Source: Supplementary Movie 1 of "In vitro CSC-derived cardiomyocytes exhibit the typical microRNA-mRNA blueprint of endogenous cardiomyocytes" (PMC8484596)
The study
The authors isolate clonal cardiac stem/progenitor cells (CSCs) from adult C57BL/6J mouse hearts, grow them in suspension as spheres called cardiospheres, and put these through a stepwise cardiomyocyte differentiation protocol (BMP-4, Activin A, FGF, Wnt-11 and Wnt-5a on days 4-8, then Dkk-1 on laminin-coated dishes on days 8-14). They compare the resulting cells with undifferentiated CSCs and heart cardiomyocytes by mRNA and microRNA profiling.

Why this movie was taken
It is a live view of CSC-derived cardiospheres from the differentiation culture, described as high magnification. Single panel, transmitted light in colour, no fluorescent marker. The microscope's on-screen toolbar is visible along the bottom (40x objective, light 69%, scale bar off). The exact culture day, frame interval and scale are not stated; the saved-file label includes "20d", whose meaning is not explained. Of 337 frames only about 109 are distinct, so many are repeats.

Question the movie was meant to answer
Do the cells of the cardiospheres show any contractile activity after the differentiation protocol, and if so, where and in what pattern?

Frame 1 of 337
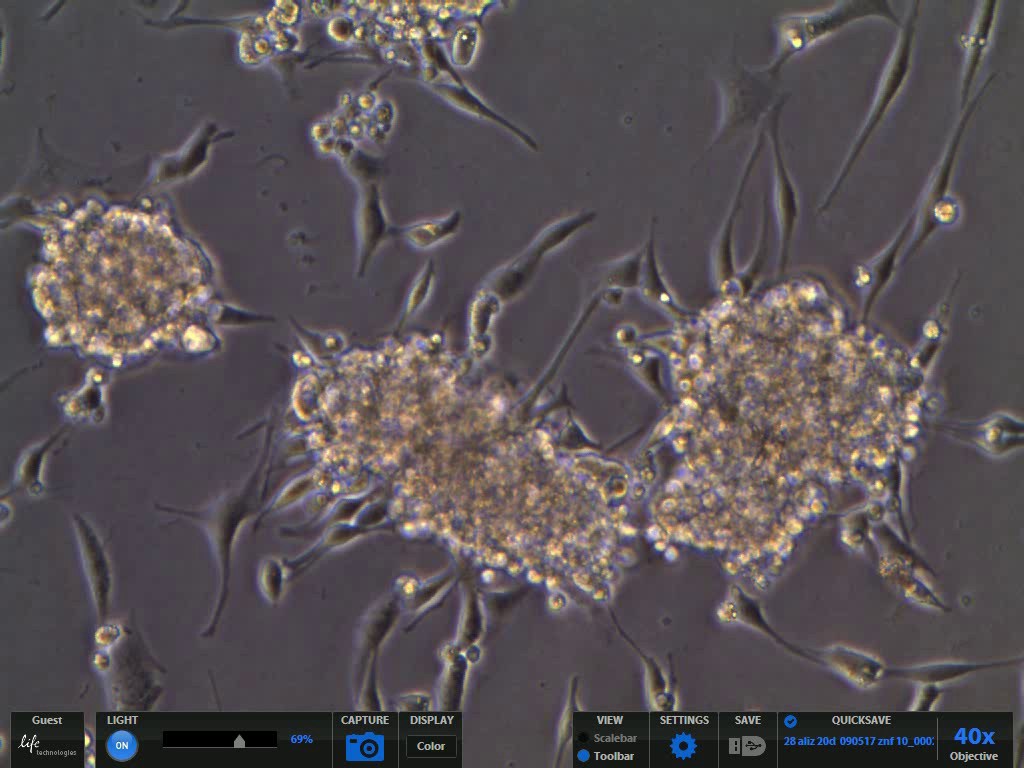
The culture holds cardiospheres, balls of clonal adult mouse cardiac progenitors, that have settled on an adhesive surface, presumably the laminin of the protocol's last stage. Several dense aggregates are attached, two of them large, irregular and nearly touching, perhaps through spreading or fusion. Tightly packed, rounded cells make up each aggregate, while spindle-shaped and branched cells radiate from its edge, evidently having gripped the substrate and begun to migrate out. Small, bright round cells along the rims could be loosely attached, dividing or dying; phase contrast cannot separate these.

In the protocol, BMP-4, Activin A, FGF and Wnt ligands push the progenitors toward a cardiac fate, then Dkk-1 blocks canonical Wnt signalling. In embryonic stem cells, Dkk-1 suppresses cardiac differentiation when given early but raises it when given late (PMC2886114), so its late place here makes sense. A working cardiomyocyte depolarises, admits calcium, releases more from its sarcoplasmic reticulum and shortens its sarcomeres; gap junctions spread that excitation so neighbours beat together. The movie therefore tests whether cells here shorten and relax rhythmically, and whether they do so singly, in patches or as whole spheres.

This single frame gives only the resting geometry. No striations are resolved, and neither shape nor packing reveals cardiac identity, so contraction must be judged from repeated, reversible displacement within the spheres, distinct from drift of the whole field.

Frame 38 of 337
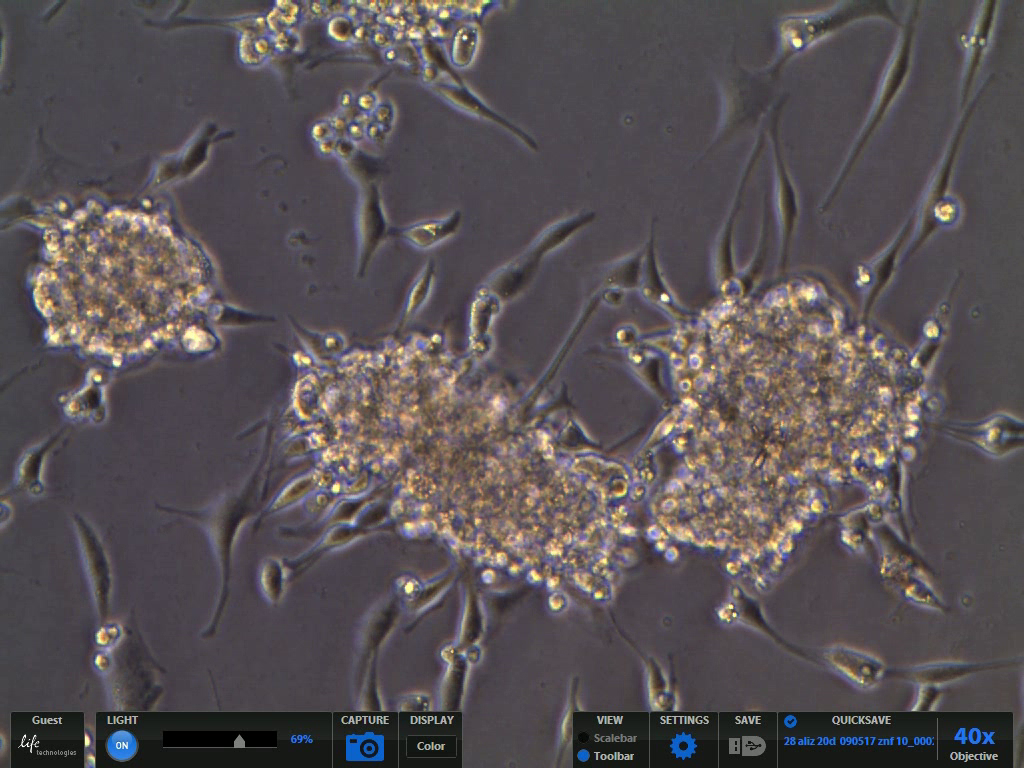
The cardiospheres show no shortening of their own over this interval. The two large aggregates keep their outlines and the narrow gap between them, and the long process stretched toward the upper edge of the left-hand one keeps its length and angle. Cells anchored to a sphere should be tugged if the whole mass contracted strongly, so this argues against a large, synchronous beat at the moments seen. It does not rule out weak shortening by a few buried cells that compliant neighbours absorb.

The spheres do shift sideways and back, most clearly around frames 11-18 in the smallest one, but by well under 1% of its width, and isolated spindle cells level with it shift with it. Contraction pulls on a sphere's own attachments; it cannot move unconnected cells far across the dish by the same amount, so a shake of the preparation or camera is the likelier cause.

The spindle-shaped outgrowth cells do not visibly migrate. Fibroblast-like cells typically crawl over minutes to hours, so the interval is probably short. These cells are the right comparison for any local beat: a sphere must move relative to them.

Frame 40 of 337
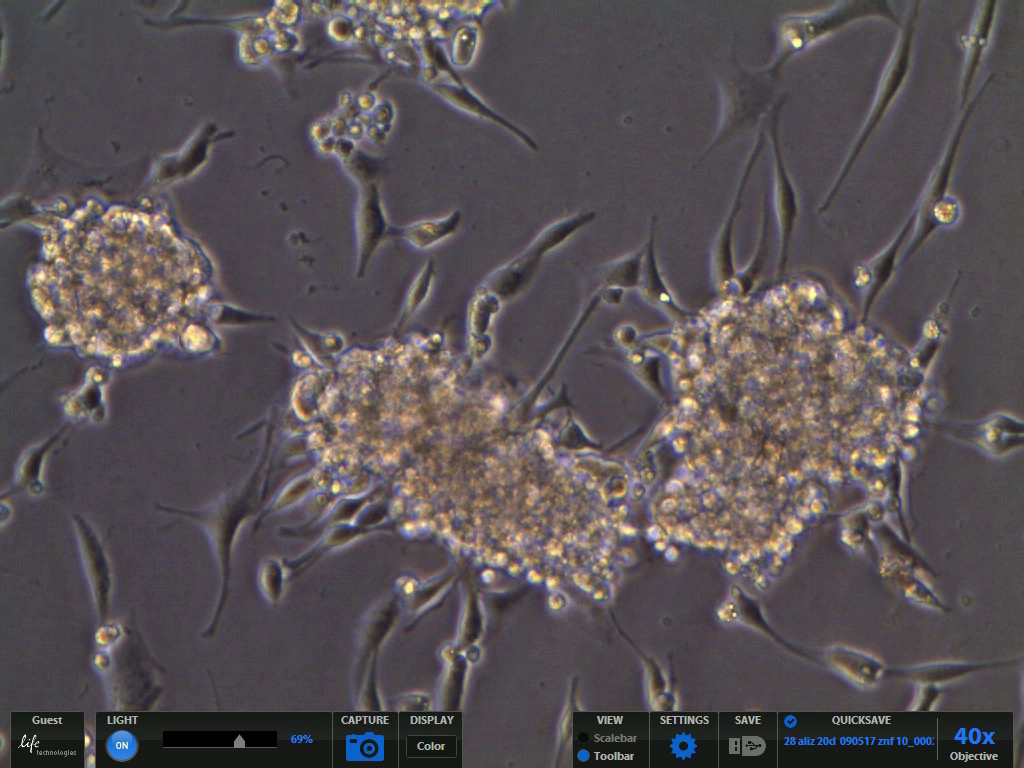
The smallest cardiosphere shifts with its surroundings, so it gives no sign of contracting. Between these closely spaced frames its free margin, on the side away from the large aggregates, moves slightly outward, by less than half a percent of the sphere's width. The short process on its opposite side, the spindle cells beside it and isolated cells level with it on the far side of the culture all move the same way by a similar amount, while the lower parts of the large aggregates hardly move.

A beating sphere would deform against its anchored processes and leave unconnected cells behind. Crawling is too slow, and no tissue force would carry scattered cells together. Probably the dish or camera shook while the picture was being recorded row by row, which makes displacement depend only on the row (PMC13289718); this would move one strip of the field and spare the rest.

The packed cells inside the sphere change in appearance in the same step, and so do outgrowth cells, so this internal rearrangement is not evidence of shortening either. Evidence for a calcium-driven beat would have to be a change of the sphere relative to its neighbours.

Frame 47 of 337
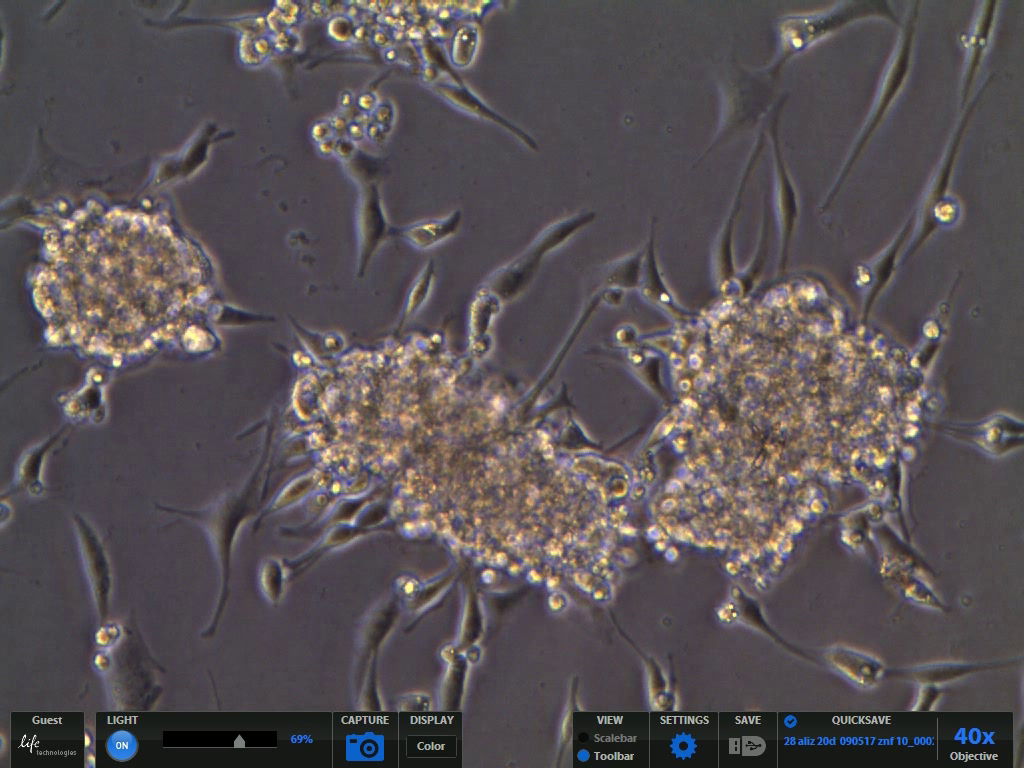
The smallest cardiosphere returns to its earlier place together with its surroundings, so this is not a second shortening. Its free margin stays in the outward position for most of the interval, then moves back inward at the current frame. The short process on its opposite side and the spindle cells beside it make the same return, and unconnected cells across the culture follow. A recoiling sphere would leave those cells where they were.

The movement is reversible and quick, as a heartbeat would be, but it is shared by cells that have no mechanical link to the sphere. A passing shake explains that better than a calcium rise in a coupled group of cardiomyocyte-like cells. Fluid flow is also unlikely, since firmly spread cells move with the sphere.

Both large aggregates keep their outlines and the gap between them, so no shared beat is visible. Any contraction in this interval is too small to separate from the common movement, and a few deeply packed cells could still be shortening weakly.

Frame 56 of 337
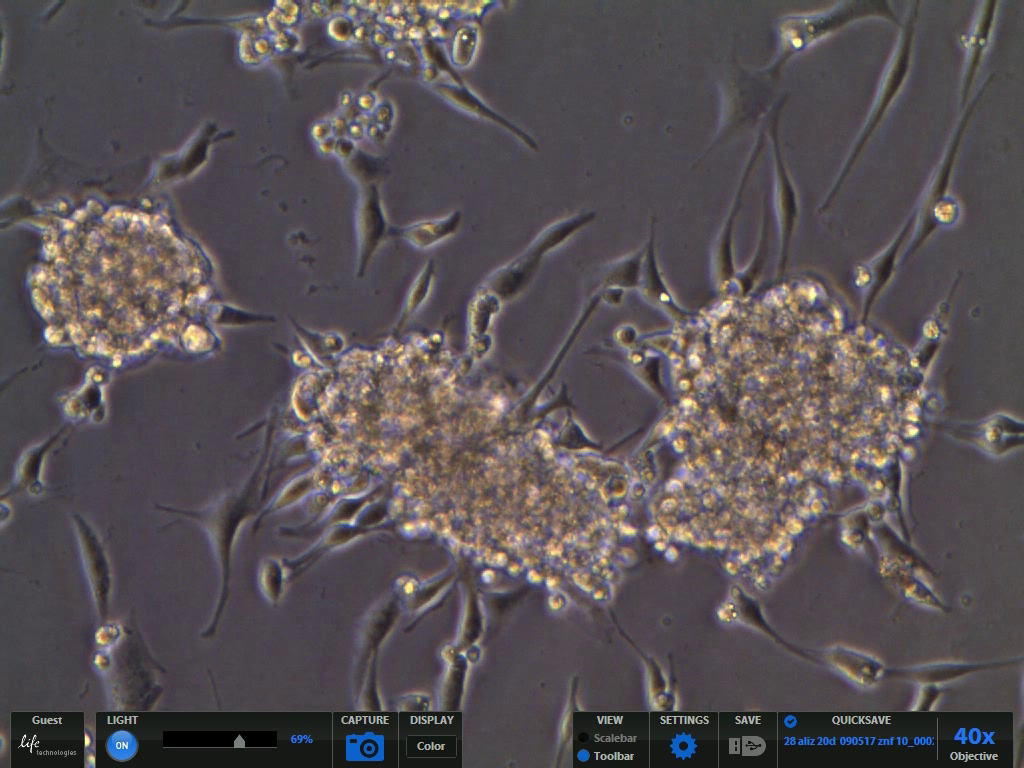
The smallest cardiosphere moves outward again, and once more its surroundings go with it. Its free margin and its short process shift by the same amount, as do the spindle cells level with it and isolated cells beyond the right-hand aggregate. The sphere is therefore carried, not deformed. Repetition alone does not strengthen the case for contraction, because a repeated beat and a repeated shake both reverse; only movement relative to unconnected cells would tell them apart, and none is seen.

The upper parts of both large aggregates lie in the strip that shifts, and they shift too. The right-hand one changes most in texture, and a dark branched feature inside it loses contrast without its margin being drawn in. A slight change of focus or compression of the picture explains this better than shortening.

If cardiomyocyte-like cells are present, their sarcomeres are producing no force large enough to pull the attached outgrowth relative to the rest of the culture. Nothing here points to excitation passing between aggregates.

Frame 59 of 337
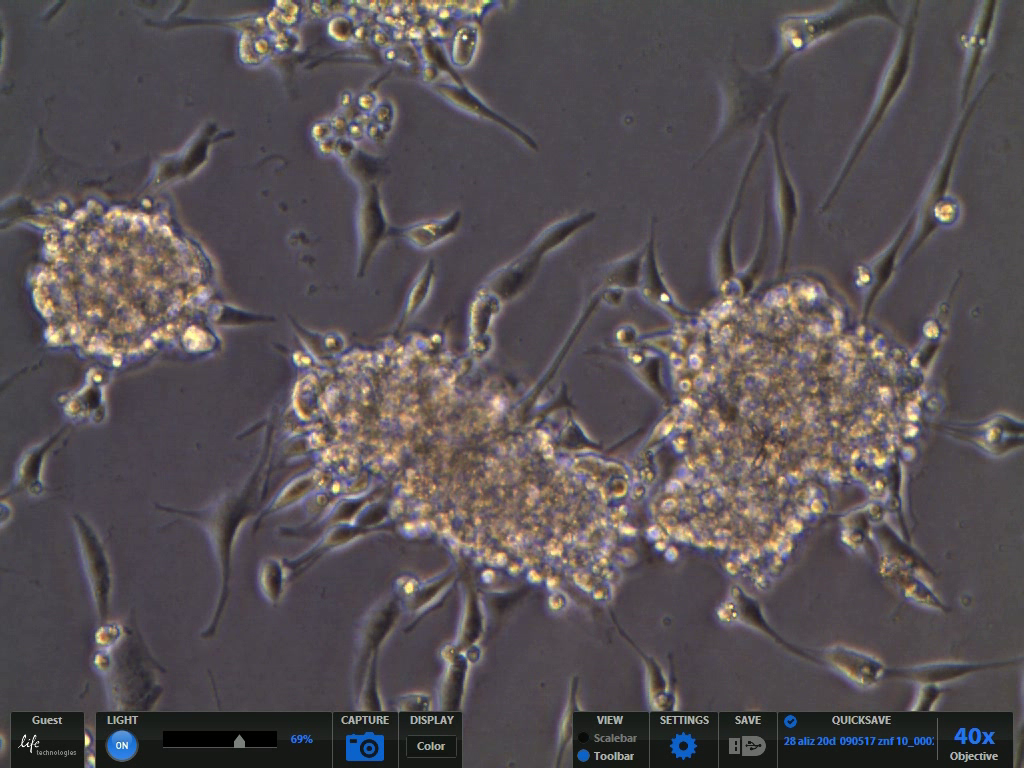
The smallest cardiosphere moves back inward with its neighbours, so it still shows no contraction of its own. Its free margin holds the outward position at first and then returns at the current frame, while the short process on the opposite side returns by the same distance. Spindle cells level with the sphere and an isolated cell beyond the right-hand aggregate do the same. An anchored sphere shortening on one side would stretch between the margin and the process; here the distance between them is kept.

The back-and-forth seen so far therefore has the reversibility of a beat without its mechanics. A shake of the preparation fits, and no beat rate should be read from it.

In the right-hand large aggregate, the dark branched feature regains contrast in the same place as the surrounding cells return. This tracks the common movement, and supports neither local shortening nor activity shared between the spheres. Calcium and sarcomeres remain unseen.

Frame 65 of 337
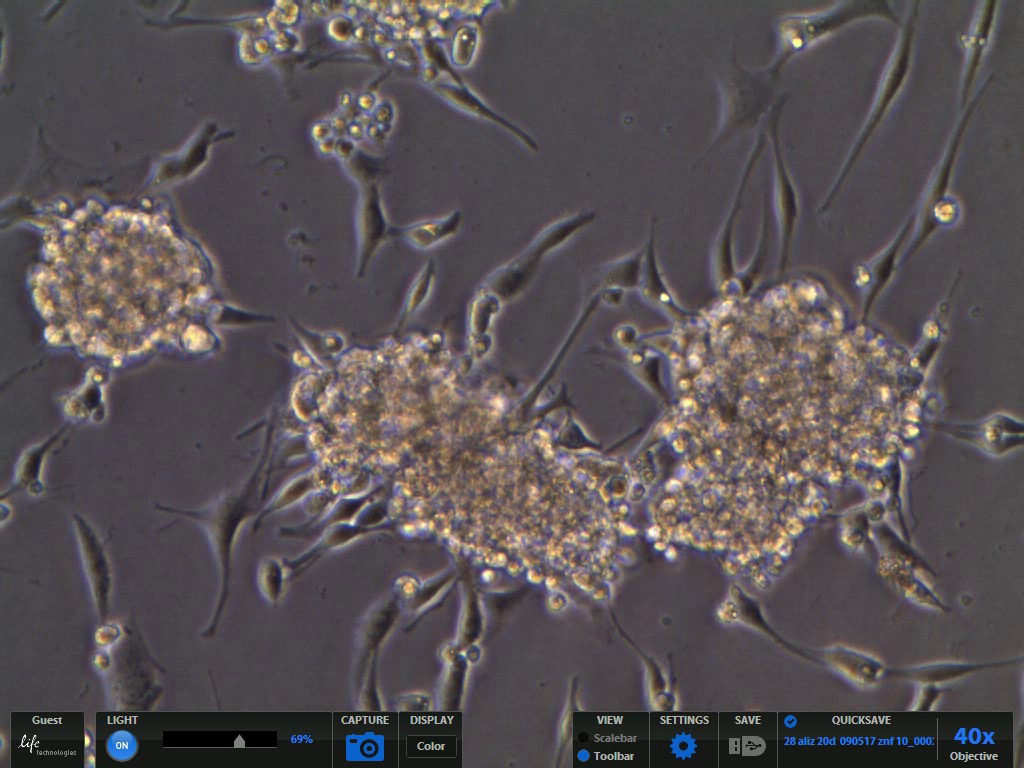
The left-hand large cardiosphere changes abruptly at the margin facing its neighbour, but cells far outside it move in the same step. The swollen, elongated cell there looks flatter and the round cell at its tip changes its bright rim. At that moment the long process above, the branched cell on the aggregate's other side and an isolated cell beyond the right-hand aggregate all shift the same way, the isolated cell most of all. Shortening behind this margin could tug on the long process, but it could not move cells with no connection to it.

The disturbance that passed through the smallest sphere earlier now seems to lie across the large aggregates. The apparent flattening is probably a small change of position and focus in a thick, refractile cell, where the bright rim can alter more than the outline.

The right-hand aggregate's branched feature fades at the same step, and the smallest sphere moves slightly with the cells around it. These coincidences come from one common disturbance, so they are not evidence of excitation spreading through bridging cells.

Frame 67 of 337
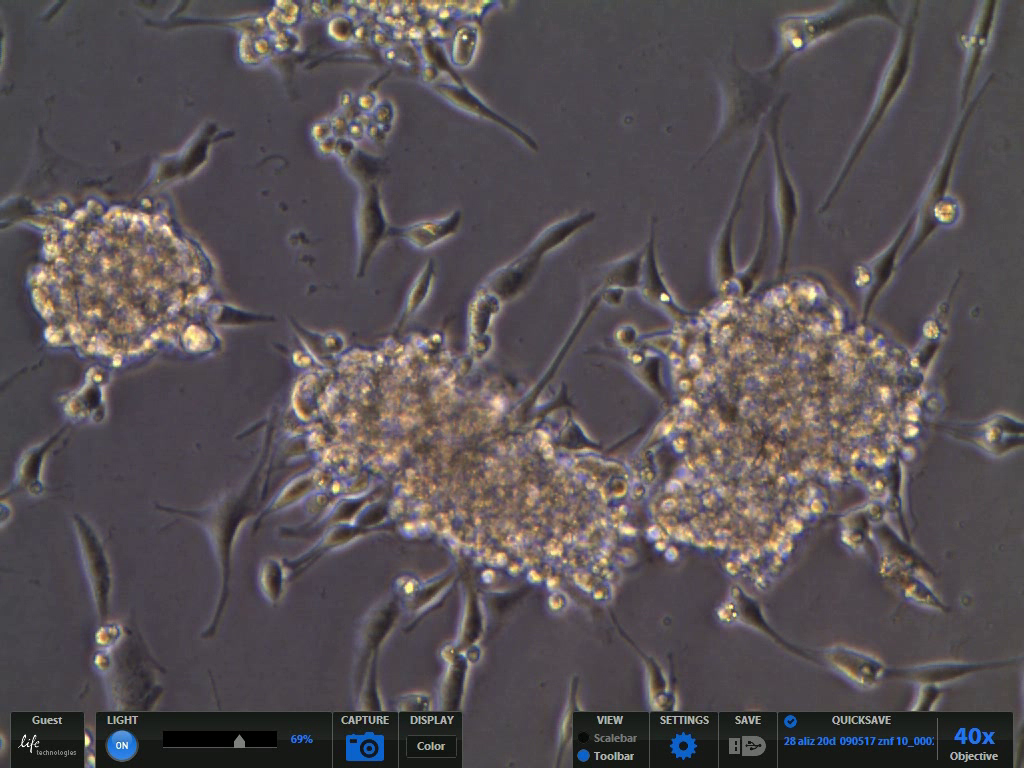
The left-hand large cardiosphere regains its earlier appearance at the margin facing its neighbour, and the cells outside it swing back too. The flattened, elongated cell bulges into a rounder arc again, while the long process above, the branched outgrowth cell and the isolated cell beyond the right-hand aggregate all return in the same direction. A twitch followed by calcium clearance and elastic recoil would restore the cell this quickly, but it would not return cells that are not attached to it. The recovery is therefore better explained by the end of a brief shake.

In the right-hand aggregate, the dark branched feature reappears in the same place with its outer margin unchanged. It fades when its surroundings are displaced and clears when they return, so it gives no independent sign of tissue tilting during a beat.

The smallest sphere shows no further shift beyond its neighbours. Near-coincident changes in the two large aggregates suggest a common disturbance, with neither electrical coupling nor rhythm shown.

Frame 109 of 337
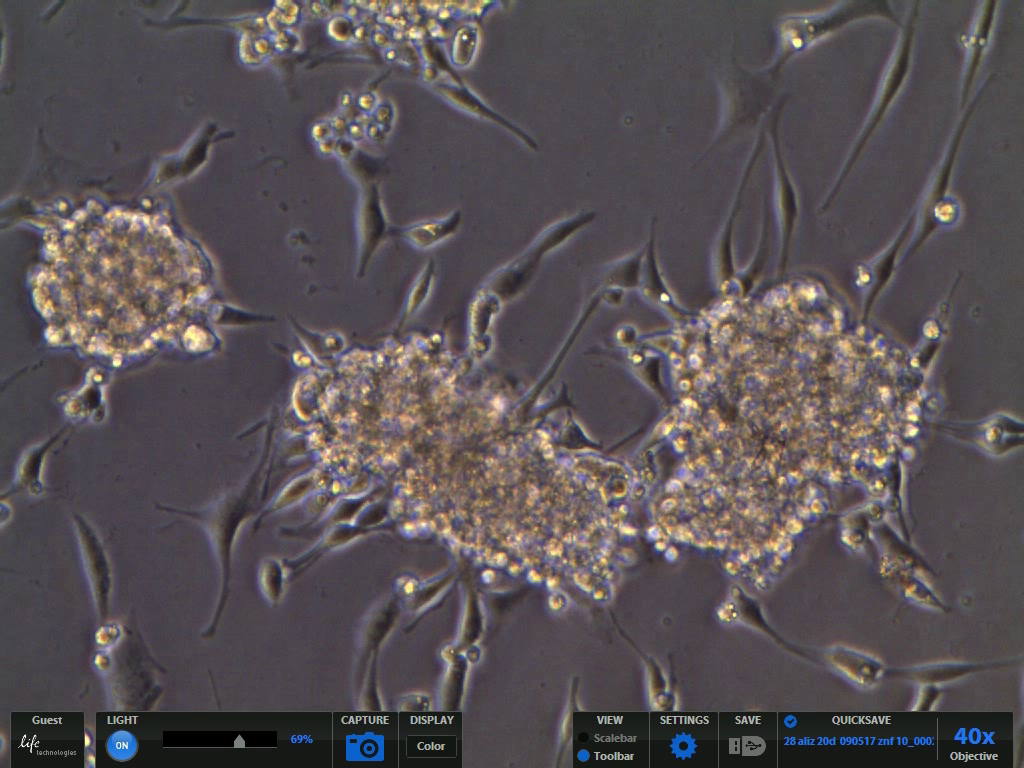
The cardiospheres show no contraction of their own over this longer interval. The smallest sphere is carried outward again around frames 83-85, as it was at frame 40, but the spindle cells level with it move with it and all return together. Near frame 105 a similar shift passes through the aggregate and outgrowth cells at the edge of the field, leaving the large aggregates almost still. These movements recur without a steady interval and do not stay with one sphere, which a pacemaker-driven group of cells should produce.

Both large aggregates keep their outlines and the gap between them, the swollen cell on the left-hand one ends with its rounded arc, and no outgrowth cell visibly migrates. If cardiomyocyte-like cells are present, they may be electrically silent, or their sarcomeres too few or disordered to deform the mass around them. Weak shortening in a few cells, or a twitch too brief for the repeated pictures to catch, could still be hidden. Excitation shared between the two large aggregates has no support here.

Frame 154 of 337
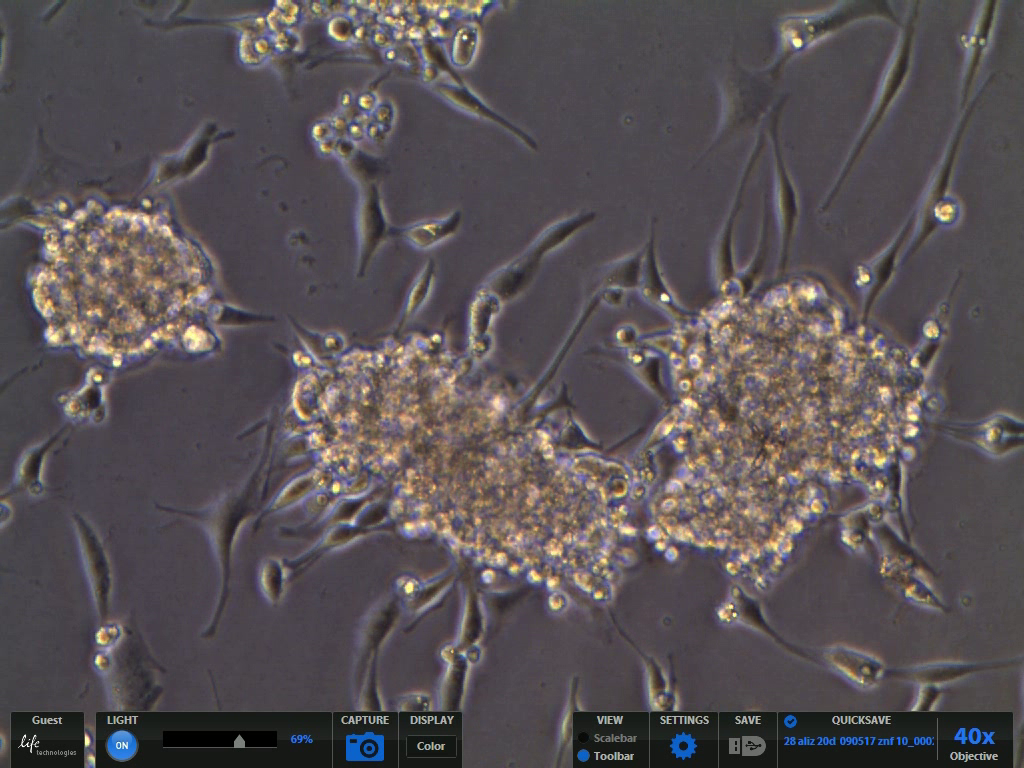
The cardiospheres stay mechanically quiet, with no shortening relative to the cells around them. The large aggregates and the outgrowth level with them are carried sideways together around frames 125 and 133, and the aggregate at the edge of the field is carried with its own neighbours around frame 150; each time everything returns. The swollen cell between the large aggregates loses and regains its crisp arc during the first of these, as expected if its appearance follows the common movement.

The dark branched feature in the right-hand aggregate has contrast again, but the tissue around it is not drawn in, so nothing suggests that it tilts during a beat. The smallest sphere keeps its shape, its large bright cell and its anchored process, and the outgrowth cells have not visibly migrated.

A second stretch without relative movement argues against strong, sustained beating of whole spheres. In other systems, immature cardiomyocytes often fire irregularly because pacemaker activity, calcium handling and coupling are incomplete. Contractile cells here may likewise be few, weak or intermittently active, although repeated frames could hide brief twitches.

